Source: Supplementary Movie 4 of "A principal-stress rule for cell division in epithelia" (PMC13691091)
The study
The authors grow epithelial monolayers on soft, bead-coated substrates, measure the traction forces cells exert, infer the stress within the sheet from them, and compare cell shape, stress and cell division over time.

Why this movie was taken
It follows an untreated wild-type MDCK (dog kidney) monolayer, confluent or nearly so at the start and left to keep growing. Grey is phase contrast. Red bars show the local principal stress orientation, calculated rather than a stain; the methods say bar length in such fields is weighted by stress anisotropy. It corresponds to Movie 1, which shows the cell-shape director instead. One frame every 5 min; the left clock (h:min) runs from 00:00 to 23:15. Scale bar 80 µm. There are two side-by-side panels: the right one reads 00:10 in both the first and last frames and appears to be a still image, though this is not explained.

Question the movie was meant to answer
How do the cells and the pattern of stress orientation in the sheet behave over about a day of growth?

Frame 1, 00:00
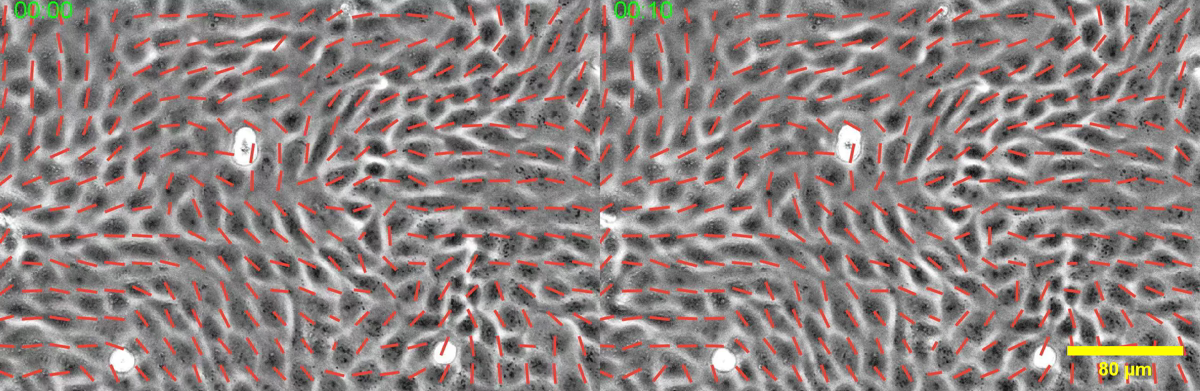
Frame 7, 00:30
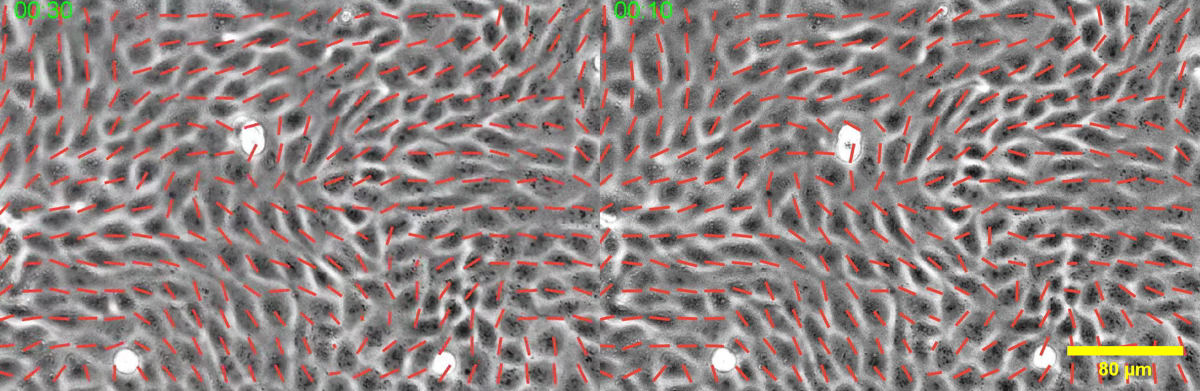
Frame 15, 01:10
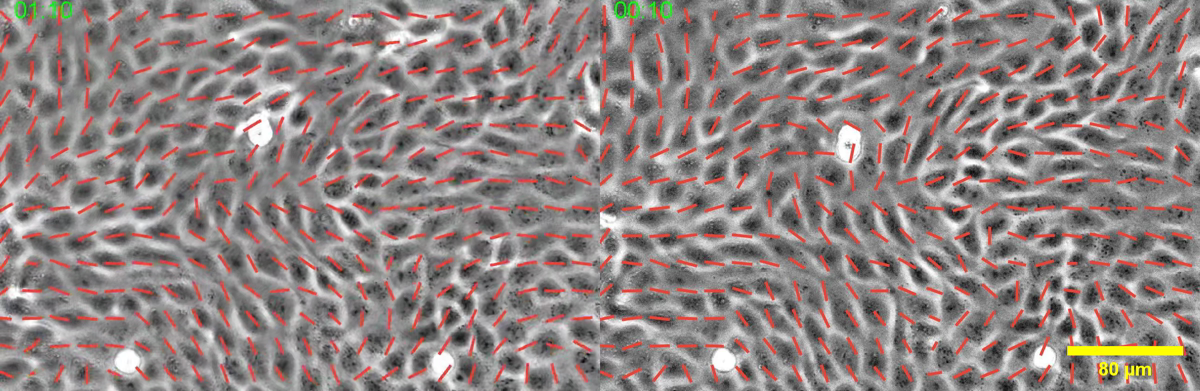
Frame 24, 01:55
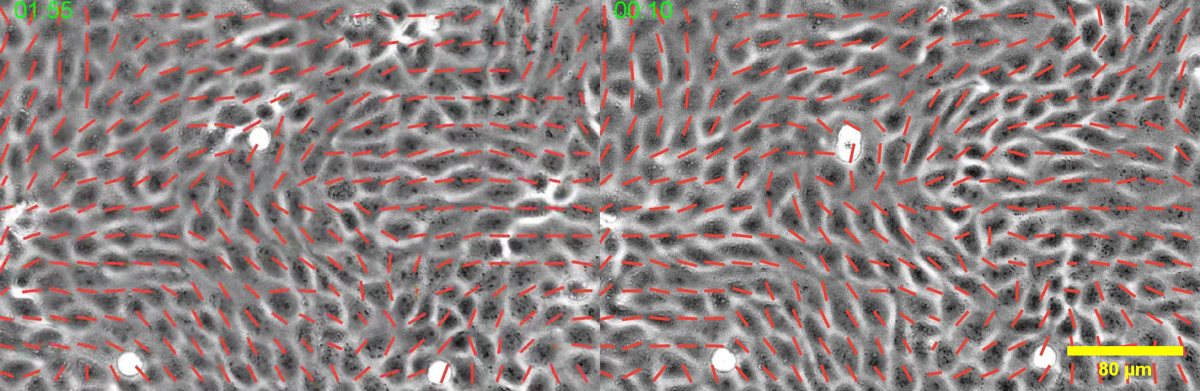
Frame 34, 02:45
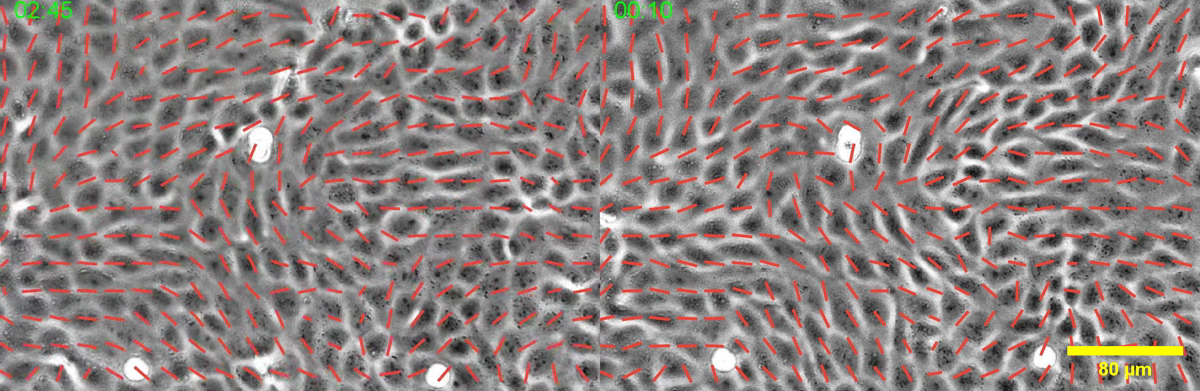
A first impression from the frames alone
Some stress axes stay fixed in place all day while cells divide, round up and are lost. The upper-left steep bars and much of the lateral sideways patches are recognisable in the first and last frames, while the centre and lower right reorganise repeatedly. The notes found that about half of measured positions keep a preferred axis, although anisotropic stress in the companion map falls about threefold. Inference: the sheet may keep a positional memory, for example in aligned matrix, lasting adhesions or constraints outside the view. A static error from the bead reference image could mimic this, and would matter more as true stress falls.

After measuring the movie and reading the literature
Stress axes stay put in one slowing sheet
In one kidney-cell sheet filmed for 23 hours, the inferred directions of stress at fixed places stayed partly the same while the stress weakened; cells moving too little to erase the pattern may be why, but the cause was not tested.

What could not be tested comes first. There is one untreated MDCK field (Movies 1, 2 and 4 are the same sheet), no raw bead images and no matrix images, so the cause remains open. Clear persistence was found in 1 of 3 independent fields.

In that field the persistence is real. Same-position agreement of stress axes falls from 0.76 at 1 h to about 0.35, then stays flat from 15 to 20 h, against a baseline near 0.06. First-to-last agreement is 0.436; shifted maps average 0.064 and reach 0.411, a narrow margin. The reader's geography is partly wrong: the upper-left and right patches persist (0.56, 0.51), but the centre (0.40) does as well as the left patch (0.33). Only the lower right is remade (0.15). The share of positions with a preferred axis proves little, since ordinary 6-10 h memories give 56-70%.

A constant bead-reference error is unlikely as the main cause here. Using stress magnitudes from Movie 2, the shared pattern shrinks in proportion to the stress, and the constant part is statistically zero, at most about 195 Pa.um against about 570 late. Early cell shape, which does not depend on beads, predicts late stress (0.366, null maximum 0.329). But a fixed inference bias would also scale with stress and is not excluded, although persistence is stronger inside the frame than at its edge. In keratinocytes a constant offset fits better.

The likeliest cause is slow turnover. Cells slow from 4.9 to about 2.5 um/h and tissue moves a median of 15 um from 6 h to the end. Results against a firm reading: following tissue beat staying put slightly over 6 h (0.66 vs 0.62) but not over the day (0.45 vs 0.50), and rotated controls did as well at the longest lags. Early stress did not predict late shape beyond the null maximum (0.178 vs 0.21). At 30 positions where early stress and shape disagreed, late stress followed neither. MCF10A decays to 0.09 by 21 h; keratinocytes, though solid-like, stay within their null.

The source paper already plots the averaged effect: Fig. S2h falls to about 0.2 at 16 h for stress and 0.13 for shape, and the text claims stable stress domains. What remains is a detail from one field: which places persist, and that the pattern fades in proportion to stress. Substrate memory is untested. Other papers were seen only as abstracts.

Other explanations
1. Constant bead-reference offset as main cause (0.12). For: resting bead positions come from SDS at the end; in N/TERT1 a constant term does fit better (10.2e4, 95% interval 5.0-14.7e4, slope about 0); in MCF10A the two models are hardly separable (ratio 0.83). Against, in MDCK: fitted offset power -2.2e4 (-10.0 to +3.8e4) (Pa.um)^2, so at most about 195 Pa.um rms against about 570 late; early shape predicts late stress. Early colour saturation is a limit on this fit. The decisive test, raw displacements, was not possible.

2. Fixed bias of inference or crop (0.15). It would scale with amplitude, so the amplitude test cannot exclude it. For: axes favour 0-30 deg; organoid bars run along the frame edge; Movie 2 has a field-wide axis (order 0.40). Against: persistence is stronger inside than at the edge (0.56 vs 0.35 in Movie 4, 0.71 vs 0.48 in Movie 2); slope stays 0.48 after demeaning; MCF10A lacks it.

3. Substrate memory, such as remodelled fibronectin or lasting adhesions (0.10). For: staying put does at least as well as following tissue at the longest lag. Against: no matrix, adhesion or cell-removal data.

4. Chance or ordinary 4-10 h memory in one field (0.08). For: n = 1 and a narrow margin over the null maximum (0.436 vs 0.411). Against: surrogates reach only 0.10.

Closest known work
Nearest paper opened: PMC13691091 (the source). Same: averaged temporal correlation of stress orientation with a slow non-zero tail (Fig. S2h), and the claim of stable stress domains. Left as additional here, in one field only: which positions persist, and that the shared pattern shrinks in proportion to stress.
Not opened, search abstracts only: PMC11059169 (stress-shape misalignment in confluent layers; correlated, dynamic domains); PMC8257581 (cell migration guided by long-lived spatial memory; about migration); PMC3585344 (limits and artefacts of monolayer stress microscopy). Similarity to these is a lead, not a test.

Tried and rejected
First colour-scale decode sampled the wrong place; redone in a check. Aligning time-median images gave no usable stage-drift estimate (correlations 0.05-0.06), so stage drift is not separated from tissue drift. The first flow script failed; the replacement recovered a known 1,2-pixel shift as 0.98,1.94, but long tracks were not validated cell by cell. Bar length as amplitude: rejected. Fraction of positions with a preferred axis as proof: rejected. Tissue-following vs fixed position: inconclusive.

